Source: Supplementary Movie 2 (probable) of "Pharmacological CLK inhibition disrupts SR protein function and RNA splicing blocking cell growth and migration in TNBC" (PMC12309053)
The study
The authors treat human triple-negative breast cancer cell lines with T-025, an inhibitor of the CLK kinases, which phosphorylate SR splicing proteins, and test its effects on growth, migration and splicing.

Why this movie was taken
It belongs to a set of three random-migration movies of MDA-MB-231 cells on collagen-coated plastic, given 0.1% DMSO (control), 500 nM or 1 µM T-025 for 24 h before imaging. The file has no descriptive caption or treatment label; file order suggests 500 nM T-025, but this is unsure and it could be another condition of the set. Single panel, greyscale: nuclei stained with Hoechst (white); cell bodies are not visible. 20x objective; the methods give one image every 15 min for 15 h, but this file has 50 frames and no printed clock. Scale bar 100 µm.

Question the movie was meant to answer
How much do the cells, followed by their nuclei, move over the recording under this condition?

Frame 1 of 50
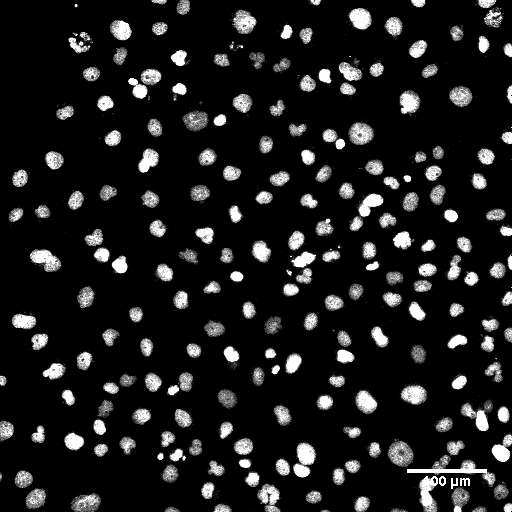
These are MDA-MB-231 cells, mesenchymal-like breast cancer cells that usually migrate singly. On collagen, such cells grip through integrins, push out actin-rich protrusions and retract their rear with myosin, carrying the nucleus along. Hoechst binds DNA, so each nucleus stands in for the position of an otherwise invisible cell. CLK kinases phosphorylate SR proteins, helping release them from nuclear speckles to guide splicing (PMC7593917). Inhibiting CLK could therefore slow migration indirectly, by altering transcripts for adhesion, cytoskeletal or cell-cycle proteins. Any drug has already acted for 24 h, so the movie tests an established state, though the file does not state the dose.

The population is subconfluent and dispersed, with most nuclei separated by gaps that leave room for random movement. Most are in interphase, but they vary strikingly: many are smooth ovals, several are roughly one and a half times as wide as typical neighbours and probably polyploid, and numerous others are lobed or clustered into pieces, suggesting faulty division or nuclear deformation. Nuclei are about a quarter larger in area than in the fastest-moving movie of the same set. A few small, intensely stained or fragmented nuclei probably belong to dying cells, although compact bright ones could also be mitotic. This aneuploid line has irregular nuclei even untreated, so shape alone cannot identify the treatment, and motility cannot yet be judged.

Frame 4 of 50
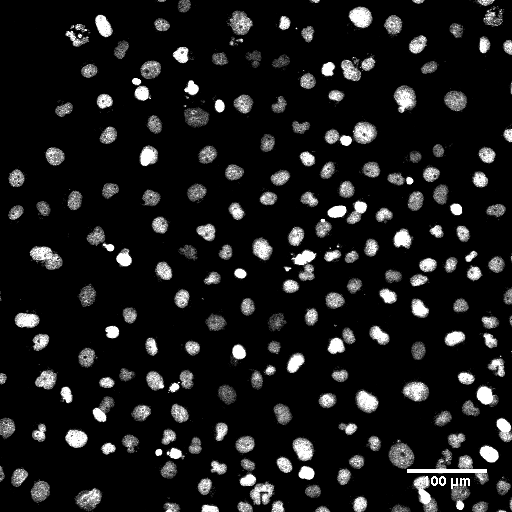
The cells are migrating very unevenly: a motile minority crosses ground while most barely shift. The typical nucleus moves about 5 µm, and some 3 µm of that is a shift shared by all of them between the first two frames. The large nuclei move no less than the rest; one large, bright, elongated one near the right edge covers about 25 µm, so size alone does not anchor a cell. Another bright, elongated nucleus slides over its close neighbour and travels roughly 45 µm, and a few others cover about 20–30 µm. These movers head in different directions, which fits independent crawling.

Several movers are intensely stained, so some of the bright nuclei I first suspected of dying or dividing belong to live, motile cells. Less-spread cells probably carry thicker nuclei, stacking more DNA in the light path. One small bright nucleus becomes larger and dimmer as it moves, as if its cell were re-flattening, though focus also alters brightness. Left of centre, by contrast, a round bright nucleus collapses within one frame into a very small, intensely stained body with a bead beside it, as expected of pyknosis in a dying cell. No division is clear.

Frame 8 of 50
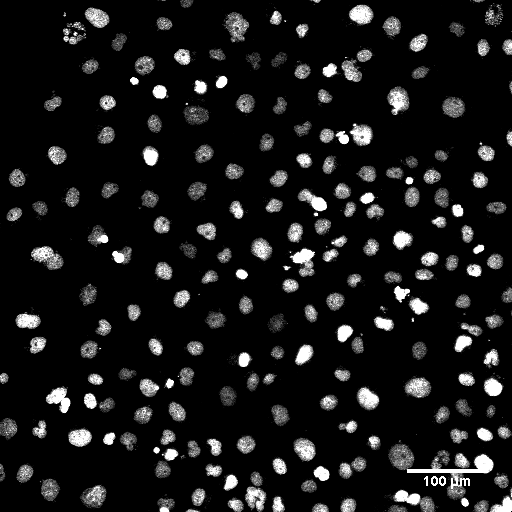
Against continued uneven crawling, one cell in the crowded right-hand half appears to enter mitosis and then struggle. Its bilobed nucleus compacts into a bright ball, then a narrow bar resembling a metaphase plate seen edge-on, but instead of parting into two sets the DNA becomes a knobbly mass with projections. This may be a disorganised or multipolar spindle, or death during mitosis; untreated cells of this line missegregate too, so it does not identify the drug.

Motility is still limited to a minority: several compact, bright nuclei travel about 20–25 µm and slip away from or up against neighbours. A large lobed nucleus at the left also slides about 20 µm beside a bright neighbour, while other large nuclei shift no more and no less than the rest. Another compact nucleus dims into a lobed shape and the elongated one near the top edge broadens as it dims, supporting the idea that rounded cells re-spread. Beside it, a nucleus already divided into round beads keeps its form. The beads stain no more strongly than ordinary interphase nuclei, so a multimicronucleated living cell is likelier than apoptotic bodies.

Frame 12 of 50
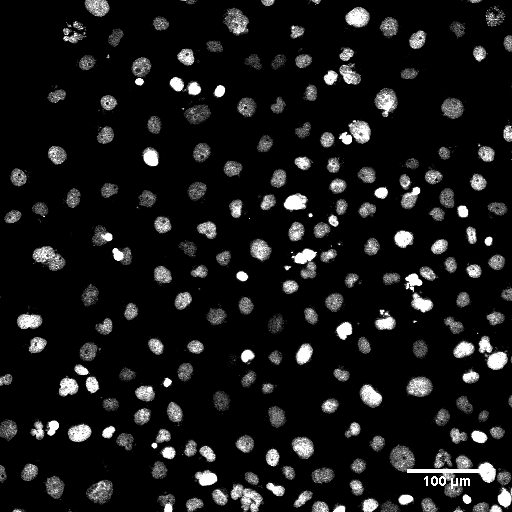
The mitotic cell that was struggling now probably dies or slips out of mitosis without separating its chromosomes. Its DNA pulls together briefly, then splits into several unequal, very bright round lumps instead of two matched daughter sets. Lumps that stay this condensed favour apoptosis; surviving micronuclei should swell and dim as their chromatin decondenses. The beaded nucleus near the top edge keeps its moderate staining and round outline, again more like a multimicronucleated cell than a dead one.

Crawling remains uneven, and large cells take part: a fairly large, bright nucleus at the crowded right edge travels about 30 µm up to a lobed neighbour, and a large budded one moves about 15 µm. Nuclear size, and probably polyploidy, therefore does not by itself immobilise a cell. Near the field's centre, another bright nucleus slides across its dimmer neighbour until the two overlap, suggesting one cell crawls over or under the other, with weak contact inhibition.

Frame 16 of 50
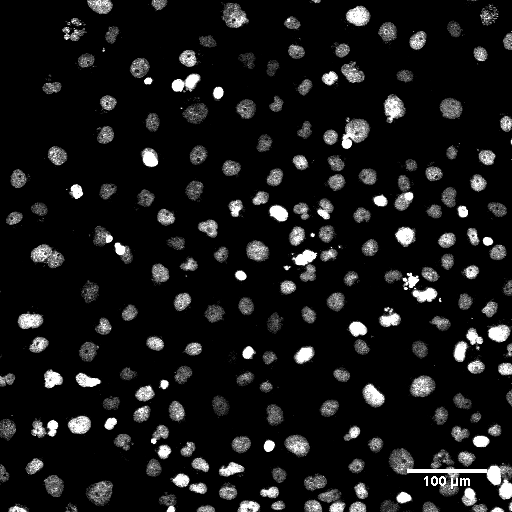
The cells keep crawling unevenly, and one encounter has now resolved: the bright nucleus that overlapped its dim neighbour near the centre emerges on the far side, about 25 µm on. The dim, lobed nucleus stays behind, so the cells passed over or under each other rather than fusing or stopping at contact. At the right edge, the large bright nucleus covers about another 30 µm, passing its lobed neighbour. This persistence shows that at least some cells, including large ones, retain effective protrusion and rear retraction.

Elsewhere, a dim oval nucleus left of centre abruptly becomes smaller and brighter in the last frame, probably through chromatin condensation at mitotic entry, though cell rounding or early apoptosis could look similar. In the crowded right half, a bright mass breaks into a rosette of small, condensed beads and stays in place. That favours apoptosis over division, but does not show whether treatment caused it.

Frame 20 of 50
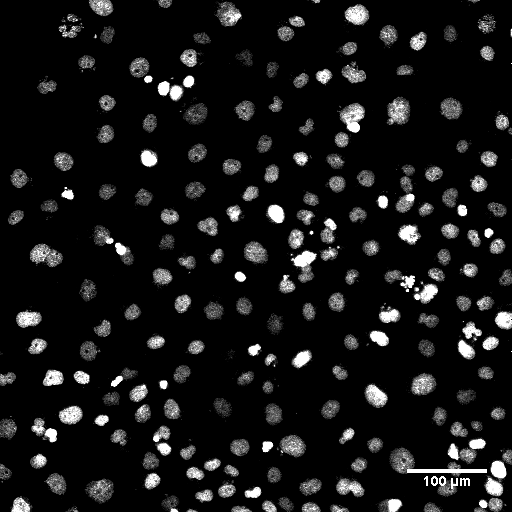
A minority of cells keeps doing most of the crawling, and contact again fails to stop them. In the crowded right half, a bright nucleus slides over its dim neighbour, clears it and ends about 30 µm on, while the dim one shifts the other way. Such passing now looks like usual behaviour, probably weak contact inhibition. Toward the top left, three compact, bright nuclei all move the same way, one by roughly 40 µm, while the giant dim nucleus beside them stays put, so this is not stage drift. They may share a local cue or simply coincide. A giant nucleus above centre also travels about 20 µm with a small bright body alongside.

The left-of-centre nucleus that condensed abruptly now shrinks further and buds off small bright pieces without forming two sets, so it is probably dying. Above the scale bar, a multilobed nucleus brightens in patches and in the last frame gives way to one compact, intensely stained body: either mitotic entry or early apoptosis. Beside the rosette, a large bilobed nucleus looks knobbly, mainly because condensed beads lie against it. The rosette stays condensed, supporting death, while the beaded nucleus at the top left persists as a broad ring of moderately stained pieces, as a living multimicronucleated cell would.

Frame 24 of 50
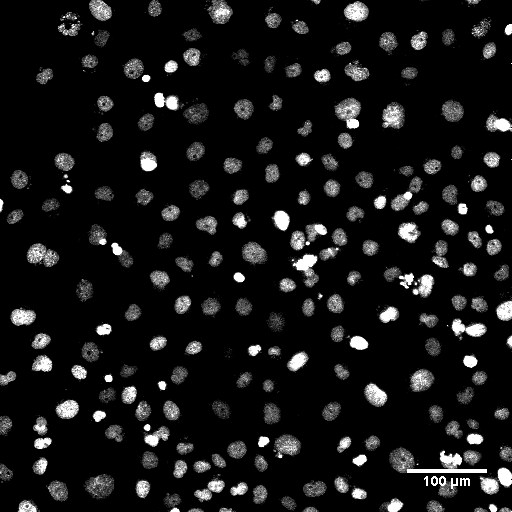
The cells go on crawling singly, and the three compact nuclei at the top left now part company: one turns away and travels about 30 µm while the other two move the opposite way. The shared cue I suggested for them therefore looks less likely than coincidence. In the crowded right half, a large bright nucleus swings round and moves about 25 µm past a lobed neighbour as a smaller one heads about 35 µm the other way. The lobed nucleus tightens, brightens and shifts about 15 µm; its cell may be crawling, pushed by the passing one, or starting to die.

Abrupt condensation is becoming the main nuclear event. Two more nuclei, one left of centre and one left of the scale bar, turn small and very bright within a frame or two, through mitotic entry or early death. The left-of-centre nucleus that condensed earlier is now separate bright fragments, which makes death likely there. Above the scale bar, the condensed body opens into a jagged crescent, either disordered mitosis or early apoptosis. The bilobed nucleus beside the rosette keeps its shape, favouring interphase lobing, and the rosette remains condensed.

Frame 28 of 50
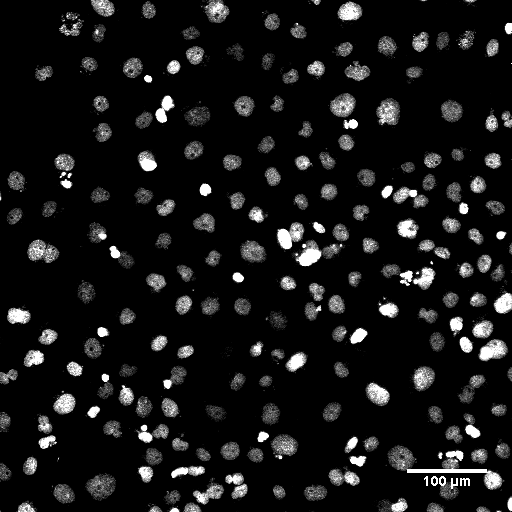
Another cell left of centre condenses its chromatin: a dim oval nucleus shrinks into a compact, intensely stained body, mostly by the last frame. That abruptness fits mitotic entry, but a neighbouring nucleus that condensed in the same way went on to fragment, so early apoptosis is at least as likely until the DNA separates. Left of the scale bar, the nucleus that condensed earlier becomes three, then two, unequal bright lobes, not matched daughter sets. The jagged crescent above the scale bar becomes a bar of bright blocks with a piece off one end. This leans toward disordered mitosis with misaligned chromosomes, but fragmentation in death remains possible.

Crawling stays uneven. A large bright nucleus near the centre moves about 25 µm against a cluster of neighbours, and a bright one in the crowded right half covers about 20 µm. Another there broadens and dims gradually while hardly moving, again consistent with re-spreading. The bilobed nucleus beside the rosette remains notched without dividing, as an interphase nucleus would, and the rosette remains condensed.

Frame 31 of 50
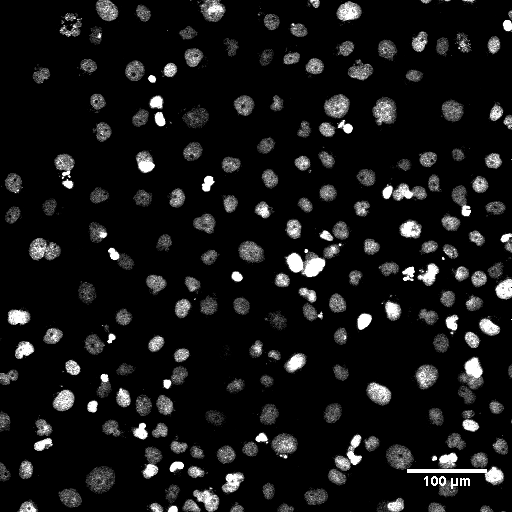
The cells continue to crawl individually, and contact can slow as well as permit movement. Near the centre, a large bright nucleus leaves its dimmer neighbour and travels about 30 µm toward a cluster, its steps shortening as it arrives; adhesion to the cluster or local crowding may brake it. In the crowded right-hand half, another large bright nucleus covers about 35 µm and ends overlapping a dim one, becoming smaller and brighter, probably as its cell rounds. An ordinary, moderately stained oval above centre also moves nearly 30 µm after barely shifting at first, so motility is intermittent and not confined to bright nuclei.

The disordered mass above the scale bar shortens but still forms no daughter sets, leaving mitotic failure or death more likely than normal division. Left of centre, a compact body becomes two unequal, touching lumps. They do not separate as anaphase sets should, so fragmentation is likelier. The lobed body left of the scale bar likewise stays condensed and undivided. In the crowded half, the tightened lobed nucleus remains compact and trails small beads, so its cell too may be dying.

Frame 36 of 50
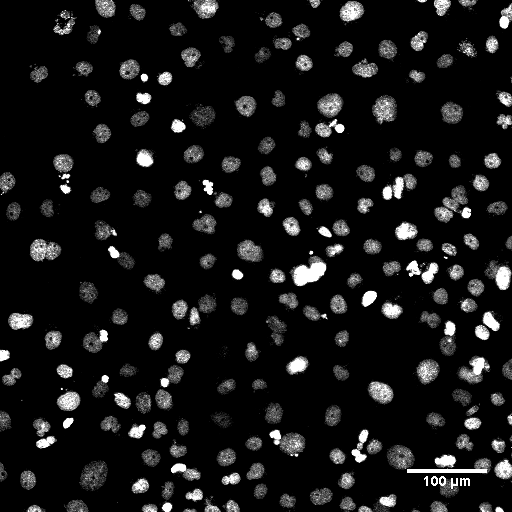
Nuclear fragmentation now clarifies two doubtful events. Left of centre, the two touching lumps become a cluster of several condensed beads without separating into daughter sets, so death, probably apoptosis, is now much likelier than division. In the lower crowded half, the large bright nucleus that had come to overlap a dim neighbour first rounds into a compact ball, then abruptly becomes a jagged, lobed mass in the last two frames. Its rounding may therefore have been mitotic entry followed by disordered segregation, or the onset of death, rather than ordinary shape change during crawling. The mass above the scale bar stays condensed and undivided.

Surviving cells keep crawling in bursts. A bright nucleus in the crowded half travels about 28 µm, mostly early, then nearly stops in open space, so contact is not needed to halt it. Near the centre, the large bright nucleus presses against another and remains there; unlike earlier pairs, they do not pass, perhaps because of adhesion or crowding.

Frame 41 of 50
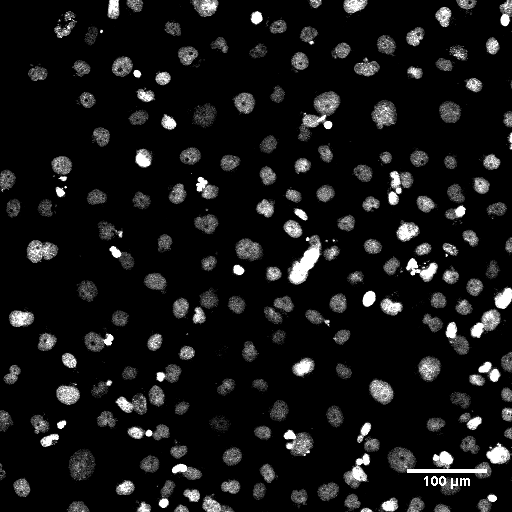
One cell has now completed chromosome segregation, which corrects my doubt about the jagged mass in the lower crowded half: it was a mitotic chromosome mass, not a dying nucleus. The DNA narrows toward a bar, then parts abruptly into two similar, intensely stained sets that separate to roughly 15 µm beside the dim neighbour, which is left behind. This fits spindle assembly followed by anaphase, so at least some cells here can still divide; the Hoechst signal cannot show cytokinesis or whether every chromosome segregated correctly.

Near the top edge, another moderately stained nucleus suddenly becomes compact and round and stays so, probably mitotic rounding, though early death is possible. The mass above the scale bar still makes no daughter sets, and the beaded nucleus left of centre stays condensed.

Crawling remains selective. A bright, spindle-shaped nucleus above the central pair travels about 35 µm, while most neighbours barely shift. The pressed pair draws out into a line, probably squeezing or sliding rather than staying locked.

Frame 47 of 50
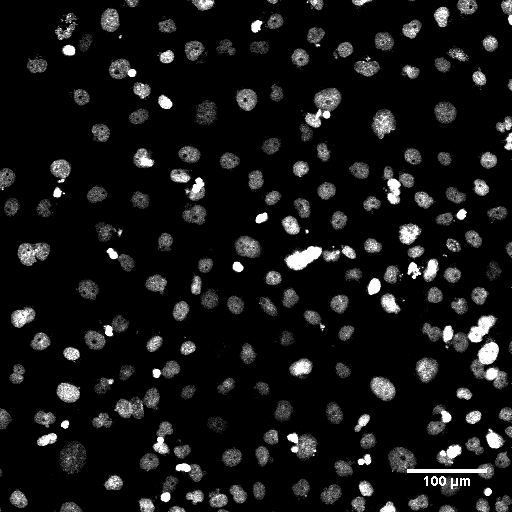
Fast crawling and continued chromatin condensation coexist in this population. In the crowded right half, a large bright nucleus drifts slowly, then surges over a bright pair and emerges beyond it, about 70 µm from its start. The spindle-shaped nucleus near the centre also travels roughly 75 µm, crossing a dim nucleus and passing close to the bright pair. These cells retain strong propulsion and weak contact inhibition. The central pair itself turns and compacts but stays together, perhaps held by adhesion.

One of the two chromosome sets that separated earlier swells and dims into a smooth oval within two or three frames, as expected when chromatin decondenses at mitotic exit. The other becomes overlapped by neighbouring nuclei, so its fate is unclear. Three more nuclei, one above the scale bar, one at the upper left and one above centre, abruptly become small and bright. All remain undivided, so mitotic entry and early death are both possible. The compact nucleus near the top edge still has not divided, weakening ordinary mitosis there.

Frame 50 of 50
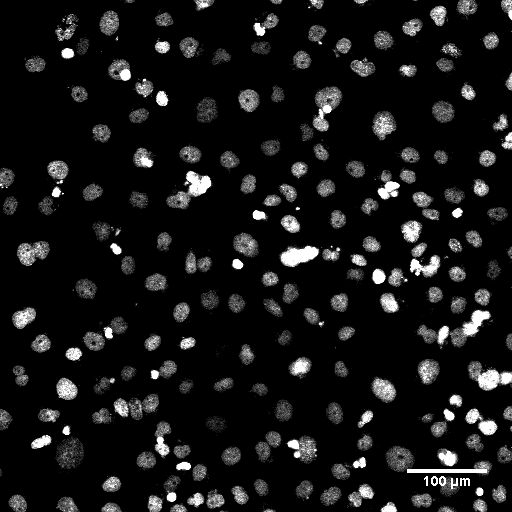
The cells end the recording still crawling in bursts, and ordinary, moderately stained nuclei share in the movement. A spindle-shaped one left of centre moves about 30 µm and stops alongside another nucleus, while an oval above the bright central pair covers about 25 µm. At the crowded right edge, the large bright nucleus travels over 30 µm and crosses a dim neighbour, again showing weak contact inhibition. The central pair stays together.

Left of centre, an oval nucleus closes in on a bright body as a lobed nucleus slides about 25 µm from below to one side. They now form a bright clump, probably overlapping cells rather than fused nuclei. The rosette stays condensed while a living neighbour presses against it. The compact nucleus near the top edge turns lumpy about three hours after condensing, if frames are 15 min apart, which favours death over division. No new anaphase appears.

Overall, the capacity to crawl survives but is low for most cells and spread very unevenly, with failed condensations and probable deaths outnumbering divisions. One movie of the same set, probably the control, shows cells that step over four times farther per frame and divide cleanly. This population therefore looks slowed, which fits CLK inhibition, though its treatment is unlabelled.

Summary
Integrin adhesion, actin protrusion and myosin contraction are known to drive crawling in cells like these; here Hoechst-stained nuclei report only where the cells go. If frames are 15 min apart, the movie spans about 12 h. From the start, cells crawled singly, unevenly and in bursts. Most stepped only 1–2 µm per frame, while a few surged, often passing over or under neighbours (frames 12–20, about 3–5 h). Bright nuclei moved slightly more than average, and nuclear size made no difference: one giant above centre moved roughly 60 µm over the movie, whereas one above the scale bar hardly moved.

Cell division mostly failed. At least nine nuclei condensed early enough to be followed for about 3 h or more. Seven ended fragmented, shrunken or lumpy, including one that formed a plate-like bar first (frames 5–13) and others condensing at frames 3, 16, 22, 23, 28 and 38. One stayed condensed and undivided above the scale bar. Only one completed anaphase, around frame 39 (9–10 h). Three more condensed near frames 43–45, too late to judge. The number of nuclei in the field stayed flat.

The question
These cells moved little. Among about 150 nuclei followed for nearly the whole movie, net displacement had a median of about 24 µm (middle half 16–40 µm) after removing some 12 µm of shared drift; about a tenth exceeded 60 µm. Bursts reached 70–75 µm within frames 41–47. Mean speed was about 8 µm/h at 15 min per frame.

The other two movies of the set put this in context. In one (MOESM8), the median step was about 6.7 µm against 1.5 µm here, mean speed was near 29 µm/h, nuclei were smaller, their number rose by about a quarter and clean anaphases recurred. That matches a published 0.51 µm/min (about 31 µm/h) for MDA-MB-231 on collagen (PMC7564475), so it is probably the DMSO control. The third (MOESM10) was slightly slower than this movie, at 1.2 µm per step. This movie is therefore very probably drug-treated, with motility cut roughly three- to fourfold. The order of speeds fits 500 nM here and 1 µM there, but the gap between the two slow movies is small, each is one field, and the labels are unconfirmed. The link to CLK and splicing is not shown by the movie itself.

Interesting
1. A grainy, apparently fragmented nucleus at the upper right in frame 1 travels about 65–70 µm by frame 50, and a ring of beads at the top left persists throughout at ordinary staining strength. Cells with badly deformed or multimicronucleated nuclei may therefore survive, and some crawl. Confidence is moderate to high for movement, moderate for micronuclei. Lamin and caspase reporters with membrane labelling would test it.

2. Condensation usually ended in fragments, shrinkage or a lasting condensed mass, rather than two daughter sets; the mass above the scale bar lasted from frame 20 to the end, over 7 h. This could be mitotic arrest followed by death, or apoptosis from interphase. T-025 is known to cause apoptosis in another breast cancer line (PMC5991599). Confidence is high for the rarity of anaphase here, low for cause. Strong illumination can also prolong mitosis (PMC10620154), but the probable control divided cleanly under Hoechst, which argues against light alone. H2B, tubulin and caspase imaging across all doses would separate these.

3. Bright nuclei include fast movers that cross neighbours, but also near-stationary bodies, probably dead. The movers may be rounded, weakly adherent cells with poor contact inhibition. Confidence is moderate for crossing, low for mechanism. Actin and focal-adhesion imaging in 3D, with ROCK or integrin perturbation, would test this.

